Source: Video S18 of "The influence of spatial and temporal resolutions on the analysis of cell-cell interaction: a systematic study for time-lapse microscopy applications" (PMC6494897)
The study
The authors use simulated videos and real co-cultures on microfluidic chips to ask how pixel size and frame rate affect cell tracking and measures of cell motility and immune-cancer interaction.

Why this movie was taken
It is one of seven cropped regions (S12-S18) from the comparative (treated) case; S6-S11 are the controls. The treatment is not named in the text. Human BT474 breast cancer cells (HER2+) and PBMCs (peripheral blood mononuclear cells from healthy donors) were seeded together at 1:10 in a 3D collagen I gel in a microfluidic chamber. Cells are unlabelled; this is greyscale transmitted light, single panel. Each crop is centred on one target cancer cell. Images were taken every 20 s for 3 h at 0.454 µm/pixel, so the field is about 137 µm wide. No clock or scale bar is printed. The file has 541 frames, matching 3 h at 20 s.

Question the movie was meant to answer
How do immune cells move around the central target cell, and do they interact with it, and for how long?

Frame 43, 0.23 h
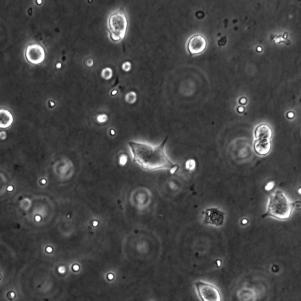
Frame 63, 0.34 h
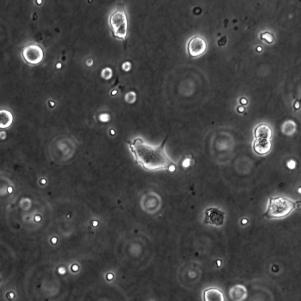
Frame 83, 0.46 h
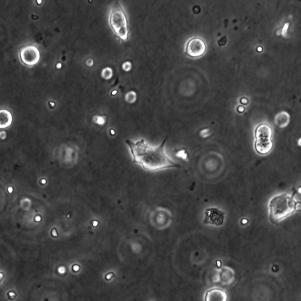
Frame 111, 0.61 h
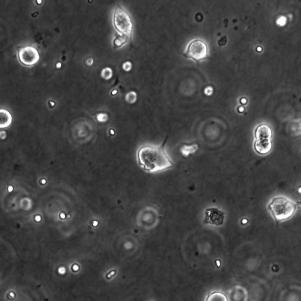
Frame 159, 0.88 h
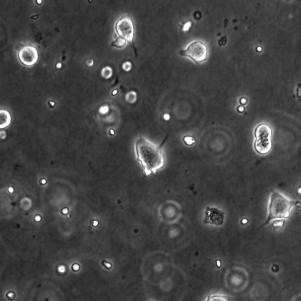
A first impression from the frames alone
A PBMC loses its outline on the target and a similar cell emerges at the opposite end. Seen: a compact PBMC reaches the flank at about 0.26 h and becomes an irregular, beaded contour merged with the target by 0.34 h. A rounded profile is later visible at the lower flank, and a compact body emerges from there and leaves by 0.94 h. Established: immune cells can crawl over or under other cells, and cell-in-cell entry is known. Inference: thin spreading over or under the target is favoured, with brief internalisation less likely. Similar vanishing and emergence occur at the skirted cell and the dumbbell pair, so this may be a common mode of contact that bright-body tracking records as lost cells.

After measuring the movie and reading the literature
Immune cell flattens and crosses a cancer cell
In one movie, an immune cell that seems to vanish into a breast cancer cell can be followed as it flattens, moves across the cell and rounds up at the far end about half an hour later; similar crossings occur in untreated cultures, and the paper itself plots one.

What cannot be settled comes first. With one focal plane and no dye, these movies cannot show whether the immune cell is over, under or briefly inside the cancer cell. The wider claim, that tracking loses such cells, did not hold up as a general statement.

The observation is real in one event. A PBMC reaches the central BT474 cell of S18 at frame 48, climbs to its corner, and by frame 66 has become a thin, dark-edged, ruffling body. It bulges past the upper edge, lies over the upper-left interior, and reaches the left flank by frame 92. A rounded profile then lies along the lower flank and turns bright at the lower tip at frames 132-142, leaving at about 168. The route is about 35 µm in some 29 min. At frames 93-97 no separate profile can be seen, so identity through that gap is inferred.

Motion inside the outline is the main evidence that this is a visiting cell. Median activity was 24.8-45.1 in 12 of 12 windows judged by eye to have a PBMC on the cell, and 6.5-10.9 in 8 of 8 windows without one, across five movies, two of them overlapping. The windows were not blinded. Against this, the target's own corner reached 27-38 for three frames with no PBMC visible. Protrusion past the border at frames 64-70 and 86-89 favours surface crawling. I put that at about 85%.

Similar profiles occur in 4 of 5 movies opened, including controls S6 and S10, so treatment is not required. S16 shares S18's field, leaving 3 of 4 independent. They are not all alike: in S6 the PBMC stays round, and at the dumbbell pair entry and exit cannot be linked. Flattening with loss of outline was followed throughout only in S18.

On tracking, my detector's hits in S18 fell to false-hit level, but across movies it did not separate occupied from empty cells. More tellingly, Fig. 6a of the paper, drawn on the S6 field, shows a track running straight through a cancer cell where I see the S6 crossing. Such cells are therefore not always lost. The supplement does state that targets were masked to avoid detecting immune cells inside them, so loss at a masked central target remains possible but untested.

The behaviour is known: Olofsson and colleagues described NK cells scanning and spreading over targets (PMC3945532). What is left is an unlabelled example in BT474 and PBMC co-culture, of modest interest.

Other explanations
1. Brief internalisation and escape, about 6%. For: round profile inside the outline at 98-131. Against: protrusion past the border at 64-70 and 86-89; no vacuole-like halo seen.
2. The later profile (98-131) is the target's own notch or ruffle and the PBMC at the tip is reached another way, about 5%. For: link lost at 93-97; the target reshapes at 98-120; target-only activity of 27-38 at 366-368. Against: sustained activity over frames 98-131 and growth of the bright body out of that profile at 132-136.
3. A second PBMC arrives from another depth, about 4%. Against: no defocused ring is seen approaching the lower tip at 118-136.
4. Repeated-frame or codec artefact: rejected.

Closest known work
Nearest, opened: PMC3945532. Human blood NK cells show 'motile scanning' over the target surface before detaching (25% of activated, 8% of resting conjugates), and activated cells spread flat on targets. Same: a lymphocyte-sized blood cell flattens, moves over a target and leaves. Differs: labelled NK cells, 293T targets, microwells; its criteria need more than 100 µm of travel, against about 35 µm here; our cell type is unknown.
PMC5321563 (opened): lymphocytes crawling inside liver endothelial cells, shown by confocal and EM; the authors say phase contrast could not show this. Differs: proven enclosure.
PMC4170134 (erratum) and PMC6650390 (collagen microwells): search results only.
Left as new: only an unlabelled BT474/PBMC example in collagen.

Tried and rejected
Automatic target mask merged with neighbours; discarded. First S6 activity region was misplaced (9 against 7); corrected to 36.9 against 7-9. The detector as a test of dropout failed across movies: hits at the activity peak were 0.18-0.56 in occupied windows and 0-0.36 in empty ones, so no general dropout is claimed. The dumbbell case (frames 250-290) has no visible profile at 276-278, so entry and exit are not linked. The second PBMC visit to the S18 centre (222-248) stays bright at the rim. No treated-versus-control rate was measured.

